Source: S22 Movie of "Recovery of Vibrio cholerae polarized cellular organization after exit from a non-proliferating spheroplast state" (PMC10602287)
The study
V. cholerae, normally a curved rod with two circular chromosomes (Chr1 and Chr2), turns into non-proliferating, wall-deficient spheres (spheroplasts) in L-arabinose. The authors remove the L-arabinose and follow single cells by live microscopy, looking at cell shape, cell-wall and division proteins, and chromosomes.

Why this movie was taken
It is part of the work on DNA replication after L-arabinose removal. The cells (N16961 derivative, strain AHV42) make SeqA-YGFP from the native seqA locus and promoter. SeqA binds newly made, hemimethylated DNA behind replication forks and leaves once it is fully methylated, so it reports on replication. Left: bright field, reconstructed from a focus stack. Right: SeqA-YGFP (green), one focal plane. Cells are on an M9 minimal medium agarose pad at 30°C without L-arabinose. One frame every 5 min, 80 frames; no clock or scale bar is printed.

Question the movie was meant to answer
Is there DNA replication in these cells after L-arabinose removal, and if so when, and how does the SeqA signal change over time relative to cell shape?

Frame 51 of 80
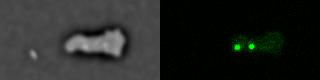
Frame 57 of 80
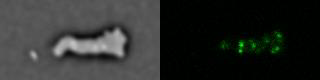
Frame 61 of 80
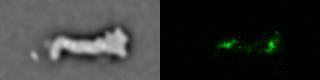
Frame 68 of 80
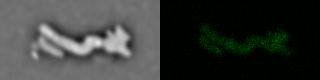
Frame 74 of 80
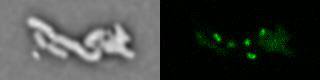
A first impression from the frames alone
Replication starts in the same spatial order twice, and the delay grows from about 5 min to 10-15 min as division seals compartments. Seen: at frame 51 two intense SeqA foci sit in the narrow extension while the wide body is still diffuse, and by frame 52 the wide body has foci too. In the third bout the rods and arm gather SeqA first (frames 72-73), the wide body stays diffuse at frame 74 and fires by frame 75. The inner daughter segment follows at about 370 min and the outer one at 385 min. The narrow end also loses its foci first at the end of bout two. Known: in a shared cytoplasm, origins of multi-copy cells tend to fire nearly together. Inference: the initiation clock is shared while the cytoplasm is continuous and drifts apart once septa close. The rod-first order suggests that rod-like regions are ahead in initiator per origin, or that the wide body carries more origins per volume.

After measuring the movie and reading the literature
Sealed cell parts start copying DNA separately
In the one Vibrio cholerae cell filmed, DNA copying began within about five minutes throughout while its parts still shared a protein pool, and over about 30 minutes later, when at least two parts were sealed off.

What cannot be tested comes first: this is one cell in the paper's only SeqA movie, with one fluorescence plane every 5 min and no free cytoplasmic marker. Cause is therefore untested.

A recovering V. cholerae spheroplast is for hours one irregular, multi-chromosome cell, then divides. SeqA-YGFP foci mark newly replicated DNA, and the diffuse remainder is a pool that foci drain.

The onsets are real. In bout 2 two intense foci appear at frame 51 in the narrow part; the wide part follows at frame 52. In bout 3 the rod starts at frame 72, arm at 73, wide body and inner daughter at 75, outer daughter at 78.

The pool shows which parts were connected. At frame 51 the focus-free wide part loses 33% of its diffuse signal (37% far from any focus) while the narrow part gains total signal. None of 35 changes between focus-free frames is such a drop, although one frame jumped +50%. At frames 72-74 the rod empties but body and outer daughter do not. The body stays at 33-37 until it falls to 16 on firing, and the SeqA step sits at the deepening arm/body notch. So 2 of 5 parts were sealed by frame 72, and these fired 15 and 30 min after the rod.

I read this as near-synchrony in a shared cytoplasm, lost after sealing (about 65%). Several measurements cut against it or blur it. Body and inner daughter tie at frame 75. The inner daughter's pool dips before its assigned focus. The arm/rod boundary is ambiguous at frame 72. One rod focus comes a frame late. More chromosomes in bout 3 would widen the spread anyway.

The 'same spatial order' is weak. It rests on two bouts, chance gives about 0.3 in bout 2, and the rod-shaped outer daughter fires last. Undivided bout 1 also staggers, 1-2-4 foci in ten minutes, so the bout 2 delay is baseline. The narrow end ending bout 2 first is not supported.

The paper reports synchronous waves and synchrony before division, and Fig 4A skips frames 51 and 72-77. Its statement holds here to about 5-10 min. Asynchronous copies are known in cyanobacteria. What is left as new, in one cell, is the drift between sealed parts and the draining that reveals sealing. Origin movies S23-S25 could not test order.

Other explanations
1. Rod-like regions ahead in initiator per origin. For: narrow part or rod first in 2 of 2 bouts with such shapes. Against: of rod-shaped parts in bout 3, the outer daughter is last and the inner ties with the body; chance of both first foci being narrow in bout 2 is about 0.3. About 13%.
2. Out-of-plane foci in the wide body; one plane only. Against: body pool flat until it falls 57% on firing; wide total falls at frame 51. About 5% for bout 3, 10% for bout 2.
3. First foci Chr1, later Chr2 (authors' reading of bout 1). Against: body and outer daughter have no foci at all when the rod fires; 5 min is short beside the 20 min between oriC1 and oriC2 in Fig 4B. About 20% for bout 2 order.
4. Jitter between origins in a shared pool. Fits bouts 1 and 2 and the late rod focus (about 60% for those); for the 30-min spread of bout 3, with more chromosomes, about 20%.
5. Slow SeqA diffusion instead of septa. Against: pool equalised within one frame at 51, but the body stays full for 3 frames (72-74) beside an emptying rod and arm. About 5%.

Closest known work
Nearest opened: PMC10602287 (source): same movie, reports synchrony before division. Left as new: the measured loss of synchrony in bout 3, and SeqA draining as a sign of which parts are sealed, in one cell.
PMC6478999 (opened by keyword): Synechococcus elongatus replicates one or a few chromosome copies at a time; asynchrony within one cytoplasm, DnaA-dependent. Here near-synchrony holds until sealing.
PMC6606864 (Bdellovibrio; opened by keyword, no match).
Abstracts only, not opened: PMC4558043, PMC3480399 (asynchronous cyanobacterial copies); PMC5145175 (SeqA and initiation synchrony in E. coli); PMC4204900 (abrupt SeqA relocalisation); PMC9640692 (initiation at fixed volume per origin).
10 searches found no initiation drift across sealed parts of a recovering spheroplast; the search covers titles and abstracts only.

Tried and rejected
Out-of-plane foci in the wide body (unlikely: flat pool). Narrow end ending bout 2 first (equal contrast). Rod shape as cause (chance about 0.3; outer daughter last). Delay growing from bout 1 to 2 (both about 5-10 min). Illumination as cause of the frame 51 drop (0 of 35, a check, with one +50% jump). Origin movies as replicates (order not resolved). Arm/rod and inner-daughter sealing left open. A slab profile crashed; checks replaced it.

